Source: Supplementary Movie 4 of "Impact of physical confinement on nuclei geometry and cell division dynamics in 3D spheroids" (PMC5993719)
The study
The authors grow multicellular spheroids of HCT116 human colorectal cancer cells, either freely in suspension or embedded in 1% low-melting-point agarose, and use 3D light-sheet fluorescence microscopy to examine nuclear shape, nuclear orientation and cell division.

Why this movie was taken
It is the unconfined control, filmed to follow cell division live inside a spheroid grown in suspension. Cells express histone H2B-mCherry, which labels chromatin (shown in grey; brighter means more signal). It is a single-panel 3D visualization, made in Imaris, of a small region of one spheroid. White arrows point to two cells to follow. For the live imaging in general, stacks with 1 µm steps were taken every 4 min; the interval for this movie is not stated separately. The printed clock (h:min:s) runs from 00:00:00 to 01:25:41. Scale bar 5 µm. Whether the 3D viewpoint moves during the movie is not stated.

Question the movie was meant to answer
How does the chromatin of the marked cells change in form and position over time, and when does each change occur?

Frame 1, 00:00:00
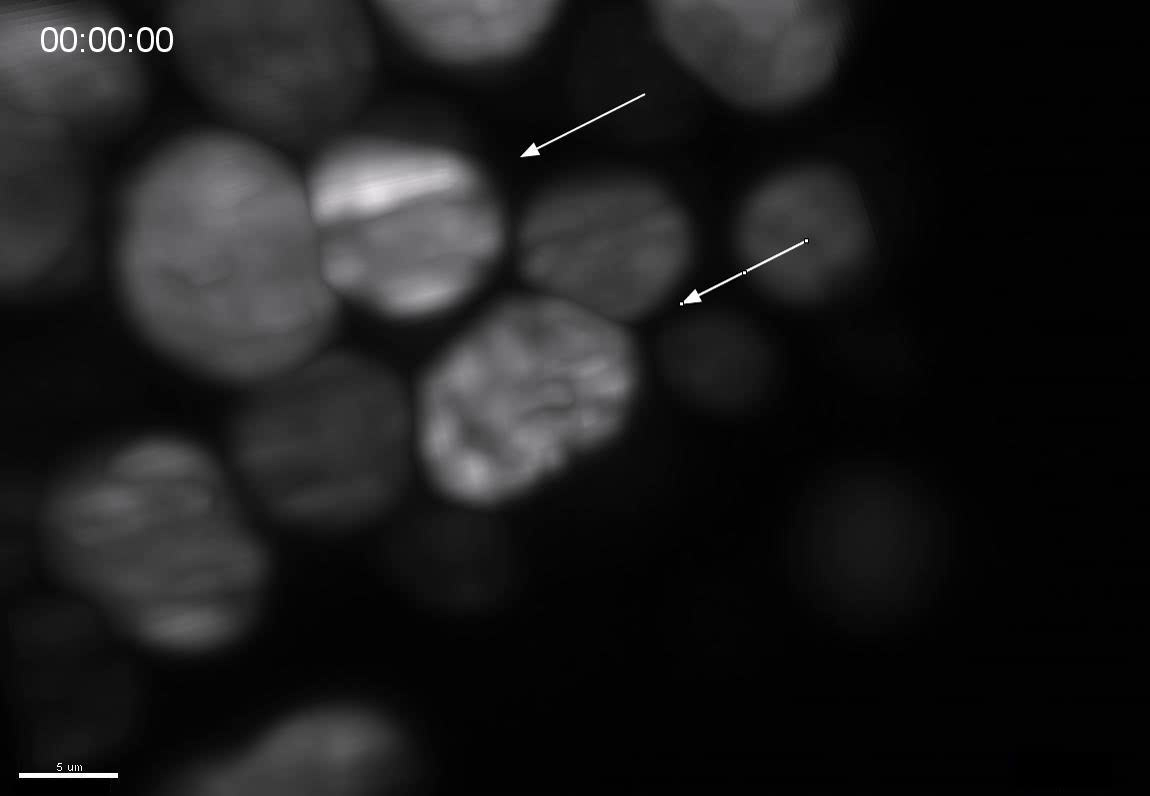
This is a small region of an HCT116 spheroid, in which tumour cells pack against one another without a stiff surrounding gel. H2B-mCherry is built into nucleosomes, so it reports where the DNA is and how tightly it is packed; membranes, spindle and cytoplasm are unlabelled, and the dark gaps between nuclei are mostly cell bodies. In dividing human cells generally, chromatin condenses in prophase, the nuclear envelope breaks down, the spindle aligns chromosomes into a plate, and sister chromatids separate and decondense in two daughters, usually within about an hour. The movie asks when the marked cells make these shape changes and where their chromatin goes when no agarose confines the spheroid.

Most neighbours are in interphase, with rounded, fairly smooth, diffuse chromatin. The lower marked cell stands out: its chromatin forms coarse, bright clumps and cords within a still nucleus-shaped outline about 10 µm across, which fits prophase, probably before envelope breakdown. The upper marked cell is harder to stage. Dense chromatin forms a bright band along one side and a smaller cap opposite, with dimmer signal between. This could be a mitotic plate or separating sets seen with another nucleus in the line of sight, or unevenly compacted chromatin in one nucleus. Later frames should decide.

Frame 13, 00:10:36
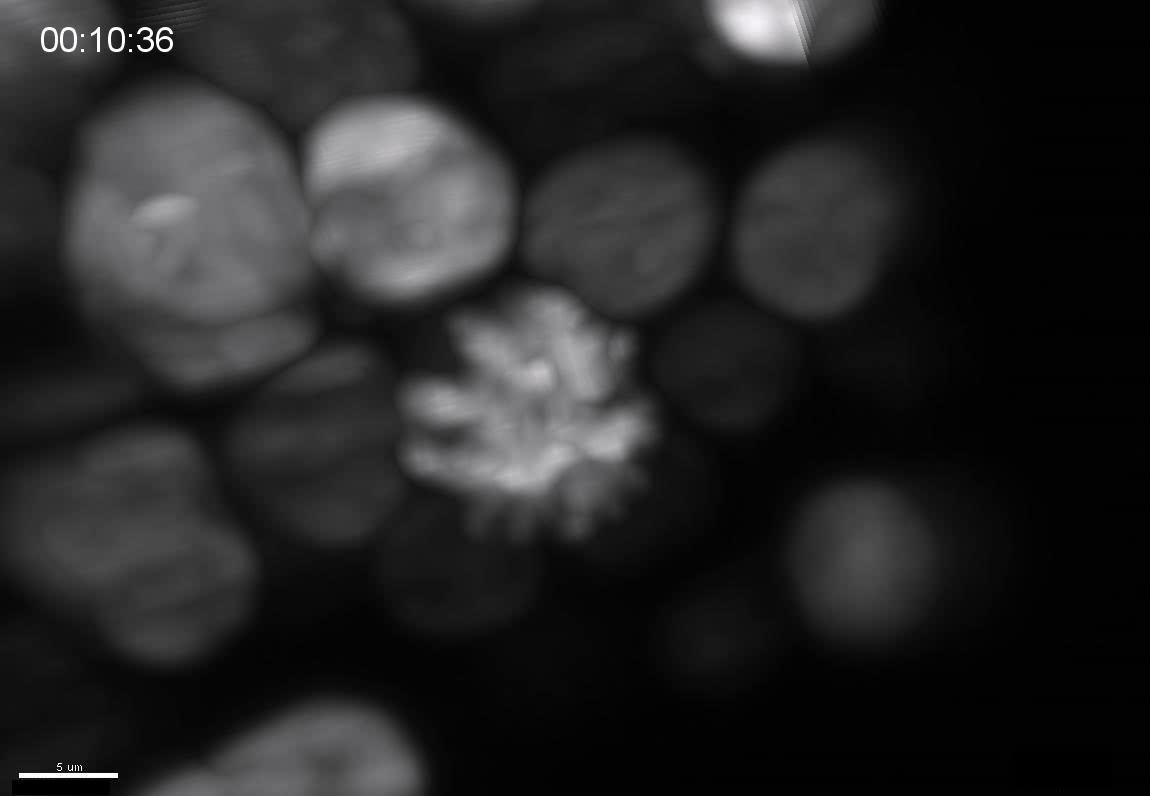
The lower marked cell has passed from prophase into prometaphase, with its chromosomes released from the nucleus and now probably being handled by spindle microtubules. By 2:39 the smooth nuclear outline has become lobed, which suggests envelope breakdown between the first two acquisitions, though neither envelope nor spindle is labelled. By about 6 min the chromatin cords have resolved into thick, separate arms. At 10:36 these radiate as a rosette about 13 µm across, wider than the original nucleus. In HeLa cells, a prometaphase rosette forms as motors draw kinetochores onto the young spindle while chromokinesins such as Kid push arms outward (PMC5832872), which would explain this shape. No compact plate is visible yet, so alignment is probably incomplete, unless we are looking down the spindle axis.

The upper marked cell keeps a smooth, round nucleus whose bright band softens without moving apart from the opposite cap. That argues against a metaphase plate or separating sets, and favours an intact nucleus with uneven signal, perhaps partly from light-sheet striping.

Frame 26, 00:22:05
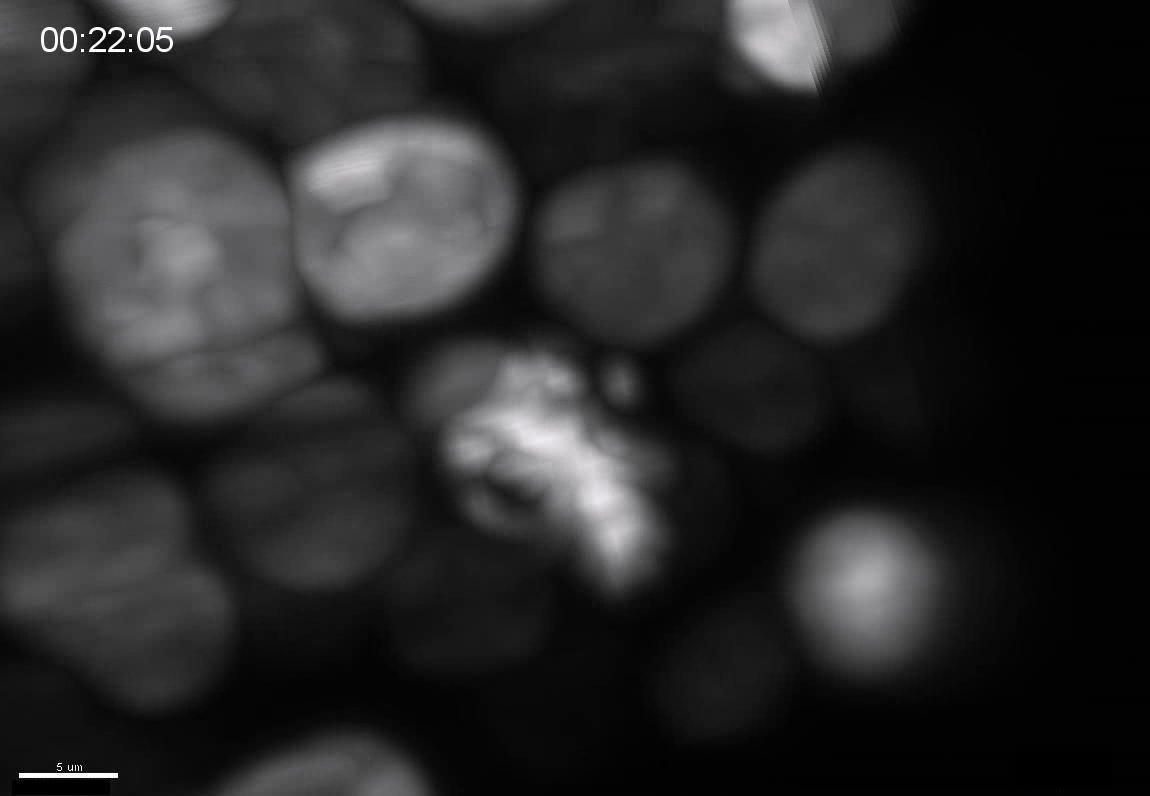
The lower marked cell is gathering its chromosomes toward a metaphase plate, but alignment is unfinished. At about 14 min thick arms still splay in all directions. By 18:33 most chromatin has drawn into an oblique bar, and by 22:05 this is a brighter, denser band about 12 µm long. The main change falls between 15:54 and 18:33, probably within one acquisition step, so its true speed is unresolved. Spindle rotation, turning a rosette seen face-on toward edge-on, could contribute to this change as well as congression.

A small chromatin body lies about 5 µm off the band, and a loop projects from the other side, probably chromosomes not yet aligned. In other human cells, motors such as CENP-E carry such stragglers to the equator, while unattached kinetochores keep the spindle checkpoint active and delay anaphase. No sister separation is visible.

The upper marked cell keeps a smooth nuclear outline with shifting internal patches, further supporting an intact nucleus.

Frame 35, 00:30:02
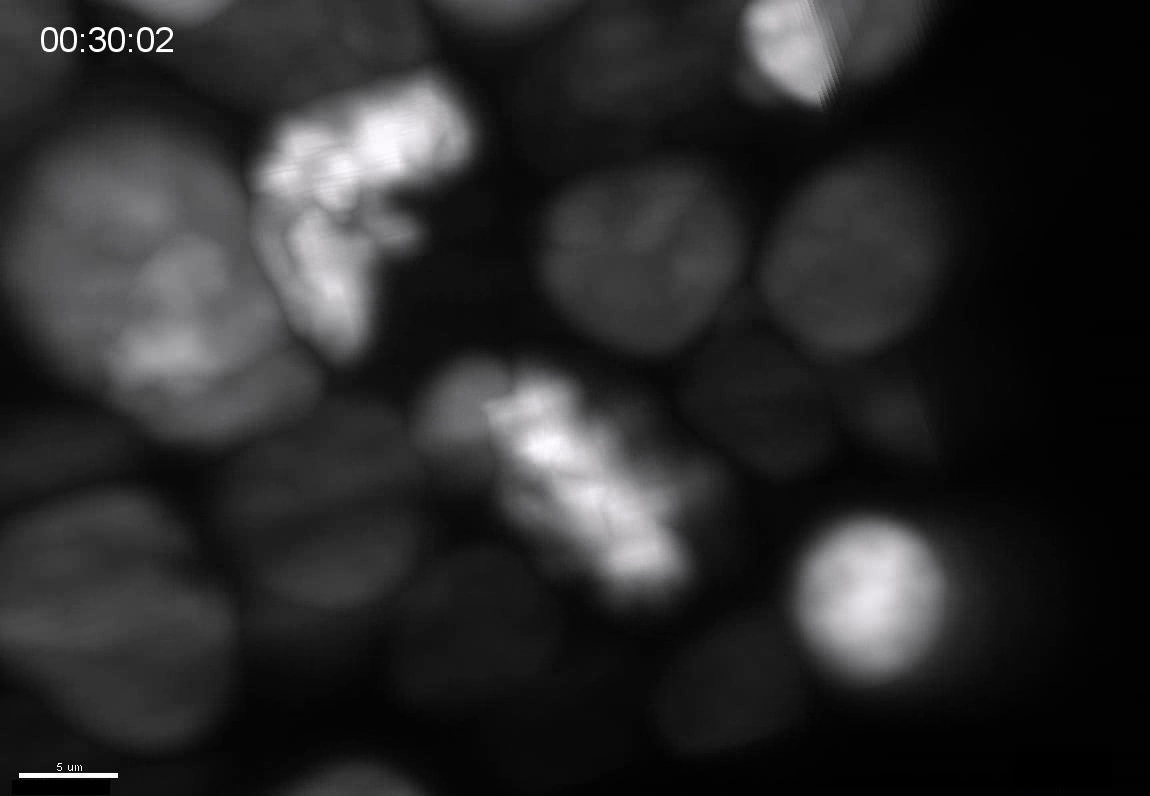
The upper marked cell now enters mitosis, about 25 min behind its neighbour. Its smooth, round nucleus holds through 24:44. By 26:30 it has buckled into a kidney shape, with a deep notch facing away from the adjoining large nucleus and denser chromatin at its ends. By 30:02 the chromatin is bright, clumped and ragged, bent into a V with a small projection, which fits prometaphase after envelope breakdown. The notch may mark where centrosomal microtubules and dynein pressed and tore the envelope, as in other human cells, but neither is labelled. The earlier note was right about an intact nucleus, but its uneven signal was probably at least partly early condensation.

The lower marked cell has almost finished aligning its chromosomes. The stray body fades by 26:30 and is no longer distinct at 30:02, when the chromatin forms a straighter plate about 13 µm long with only a faint fringe. The straggler probably joined the plate, though it may have moved out of view. Sister chromatids have not visibly separated, so anaphase has not begun.

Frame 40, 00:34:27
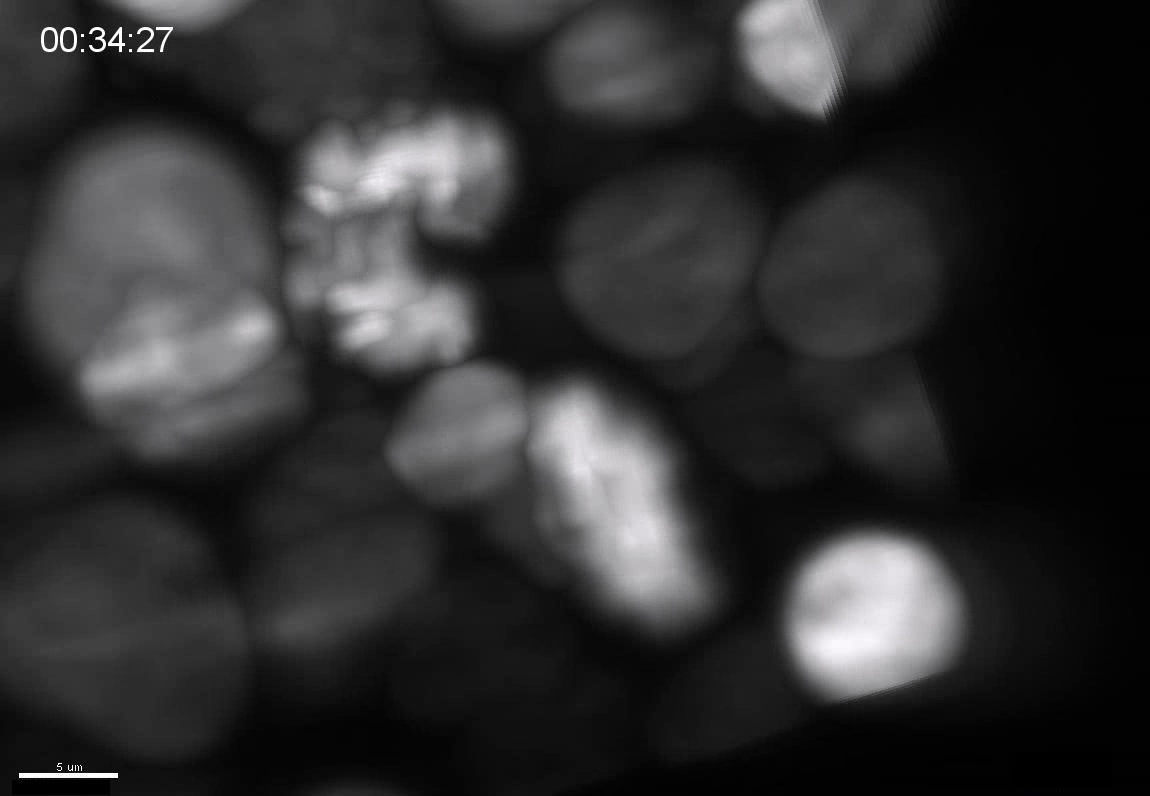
The upper marked cell is in prometaphase, its chromosomes spread around a clearing rather than gathered at an equator. The V-shaped mass has opened into a C about 13 µm across, with two clumped arms joined by dimmer, strand-like chromatin beside the large neighbouring nucleus. In other human cells, early prometaphase chromosomes often form a ring around the growing spindle, so the clearing probably holds microtubules, though they are unlabelled. The two arms could pass for separating sister sets, but anaphase is unlikely because no plate came first and the envelope probably broke down less than 10 min ago.

The lower marked cell now looks to be in metaphase. Its plate is smoother and thicker-edged, the fringe has gone and no straggler is visible, so congression is probably complete. About half an hour after its likely envelope breakdown, the sisters still have not visibly separated. The plate's small shift partly reflects movement of the whole field.

The images repeat until 32:41, so these changes belong to one acquisition step and their speed is unresolved.

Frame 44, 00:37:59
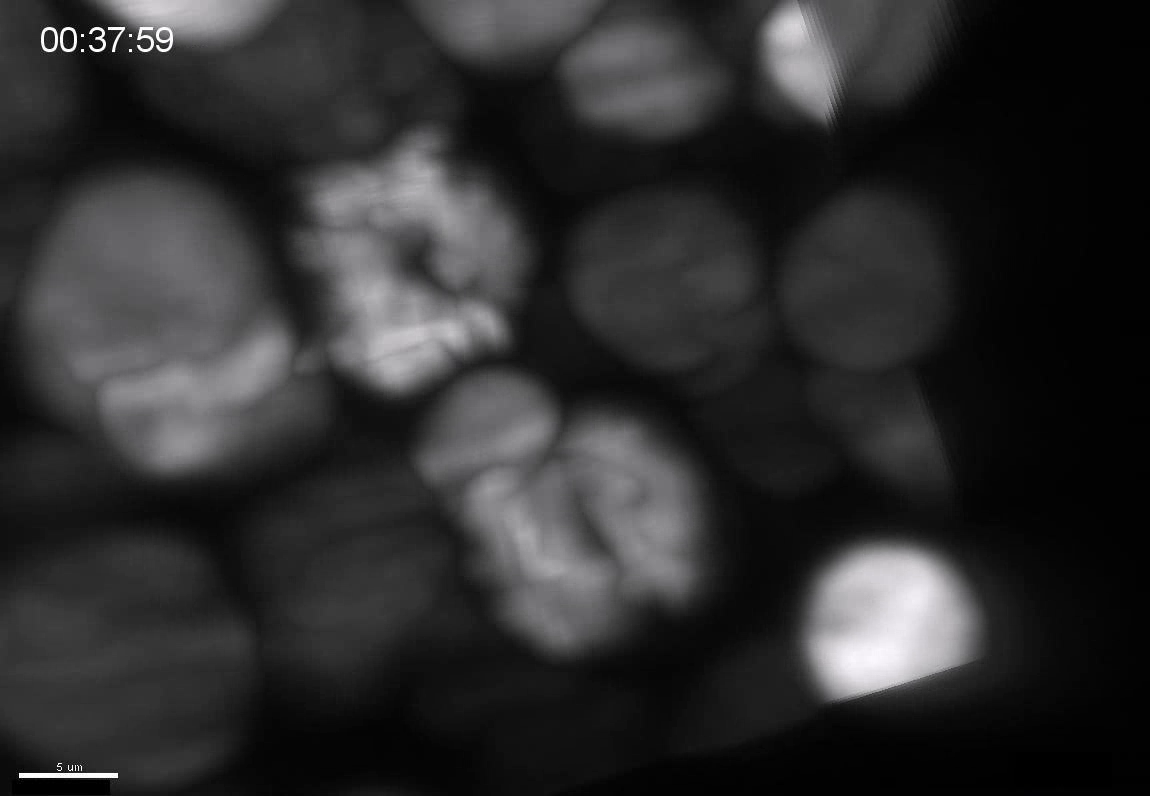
The lower marked cell has probably entered anaphase: its metaphase plate has become two roughly parallel chromatin masses, each about 11-12 µm long, with centres 5-6 µm apart and a dark cleft between them. That spacing fits sister chromatids being pulled toward opposite poles. In human cells generally, satisfying the spindle checkpoint activates APC/C, which frees separase to cut cohesin. This comes about 35-38 min after likely envelope breakdown. The masses still seem to meet at one end, so a ring-shaped plate tilting face-on is possible; further separation would exclude that.

The upper marked cell remains in prometaphase. Its C has closed into a nearly complete ring around a small clearing, with chromosome arms projecting outward. This strengthens the view that the two arms were one ring, not sister sets. A small body toward the large neighbouring nucleus may be an outlying chromosome.

Both changes appear together after 37:06, so the chromatin's true speed is unresolved.

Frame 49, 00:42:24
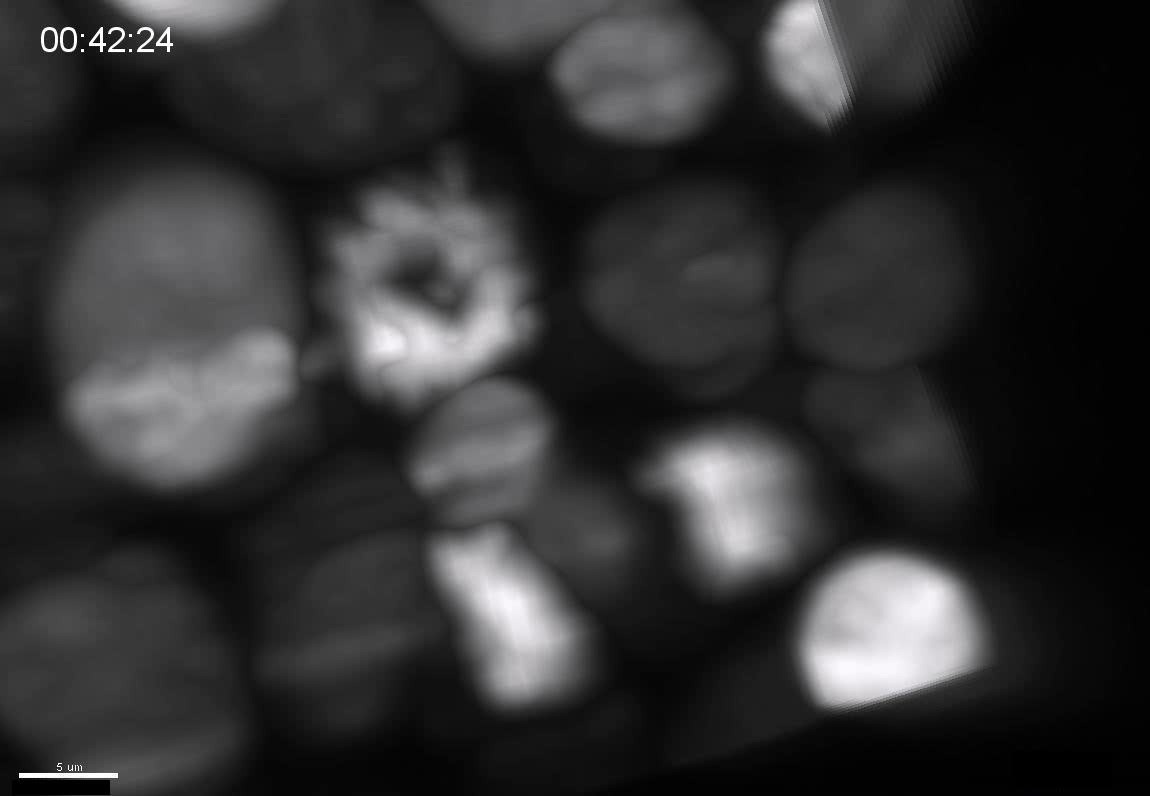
The lower marked cell is now clearly in anaphase, with its spindle pulling two sister chromatid sets toward opposite poles. Their centres have moved from 5-6 to 12-13 µm apart, with no visible chromatin bridge, so the chromatin has divided into two sets. A plate tilting just before the split cannot be excluded for the previous view. Both sets lie across the separation axis, as expected of spindle-driven segregation. They have shortened to 8-10 µm and brightened, probably because the sets are now seen nearly edge-on and are more tightly bundled. Extra compaction of the chromosomes themselves is uncertain: light microscopy has suggested it, but electron microscopy of human RPE1 cells finds steady volume in early anaphase and swelling later (PMC11346515). Shortening kinetochore fibres and sliding midzone microtubules probably both contribute to the movement. The average of roughly 1.7 µm/min spans one acquisition step, so faster movement could be hidden. A spur on one set may be a trailing arm; the dim, smooth body between them is more likely a neighbouring nucleus than lagging chromatin.

The upper marked cell has tightened its chromosomes into a rounder ring about 11 µm across, with a larger clearing and outward-pointing arms. This fits late prometaphase, or a forming plate seen down the spindle axis. A faint body still lies outside it, and no sister separation is visible.

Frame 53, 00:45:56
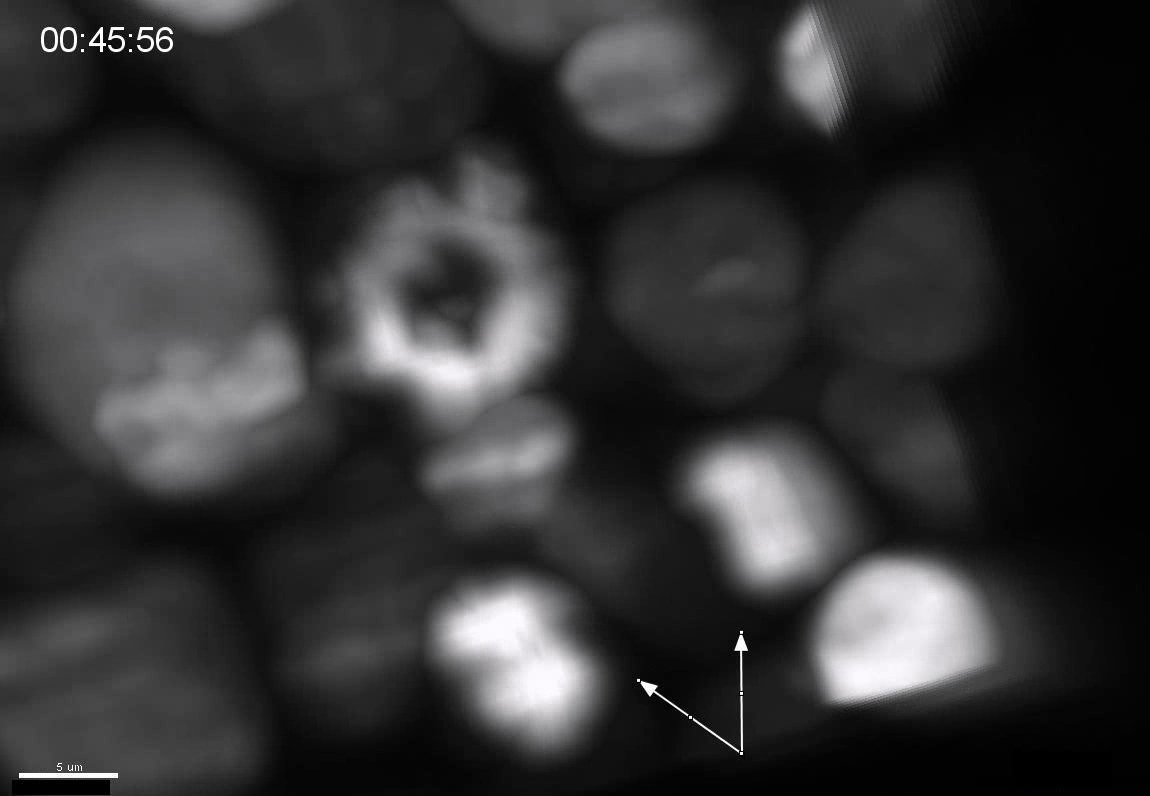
The lower dividing cell has reached late anaphase or early telophase, and the separation of its sister sets is slowing. Their centres are now roughly 15 µm apart, only about 2 µm more than before and still with no visible bridge, although a tilting axis could hide some movement. In other human cells, kinetochore fibres have largely finished shortening by this stage and spindle elongation adds the last distance. One set has become a very bright, two-lobed mass. Its outline is no smaller than before, so a curved set turning in view is likelier than further packing. Its sister remains a bar about 8 µm long, with its spur reduced. Neither has the soft, rounded look of a decondensing nucleus, and the cleavage furrow is unlabelled.

The upper marked cell has a smoother, more open ring, its clearing now about 5 µm wide, while most arms have drawn in and the outlying body now touches the ring. In HeLa cells, chromosomes gather as an equatorial ring around the spindle before sisters attach firmly to opposite poles (PMC5832872). An open centre therefore fits late prometaphase seen down the spindle axis better than a finished plate. One clump still projects, so alignment is probably unfinished.

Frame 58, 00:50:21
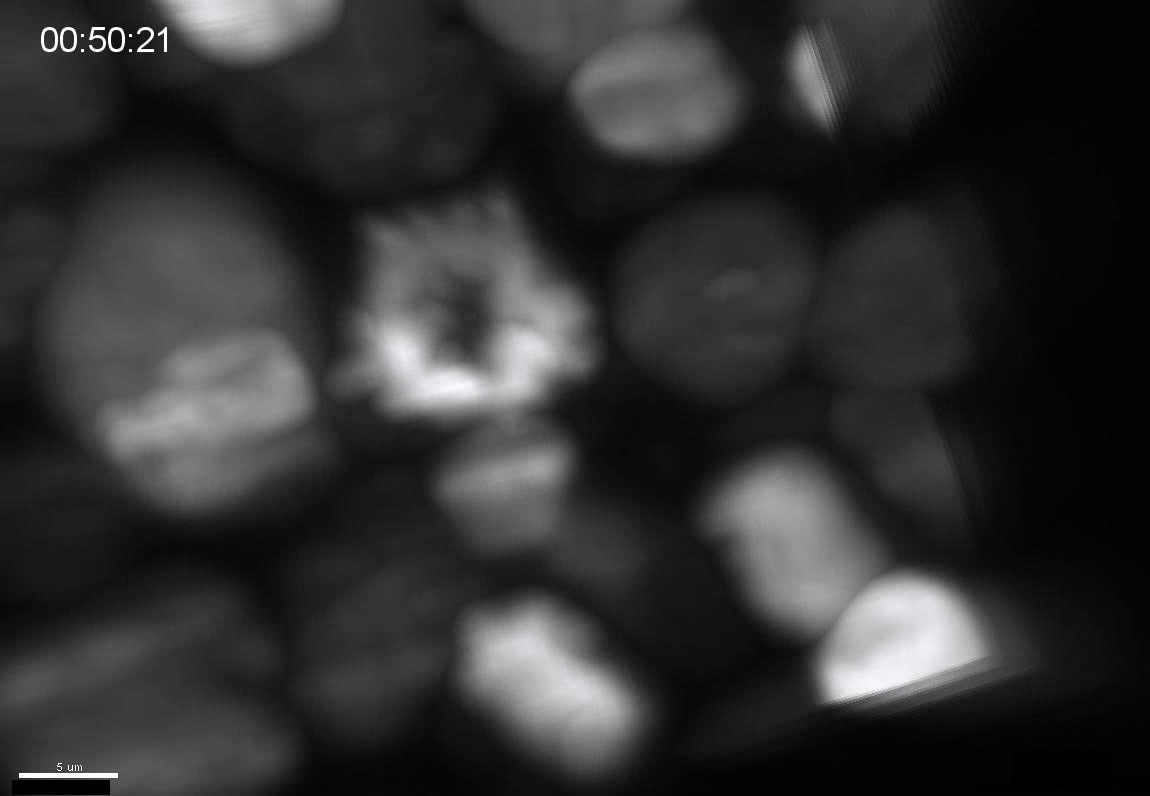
The lower cell's sister chromatids have stopped separating and are probably entering telophase. Their centres remain about 14-15 µm apart while both sets drift the same way as the surrounding nuclei, so anaphase movement seems largely finished. Both masses have lost about a fifth of their signal, while a bright neighbouring nucleus has hardly dimmed. Only the set nearer that neighbour has clearly broadened; the two-lobed set has lengthened without spreading, into one lumpy mass, so its lobes were probably views of one sister set. This fits the start of chromatin decondensation, although a change in depth or orientation could contribute. In other human cells, falling Cdk1 activity and phosphatases reverse mitotic phosphorylation, allowing envelope reassembly and chromatin loosening; neither envelope nor furrow is labelled here.

The upper marked cell is still in mitosis, more than 20 min after likely envelope breakdown. Its ring has become ragged again, with arms projecting and the clearing narrowed to about 3 µm. Chromosomes are probably still congressing, or the ring is tilting. No sister separation is visible.

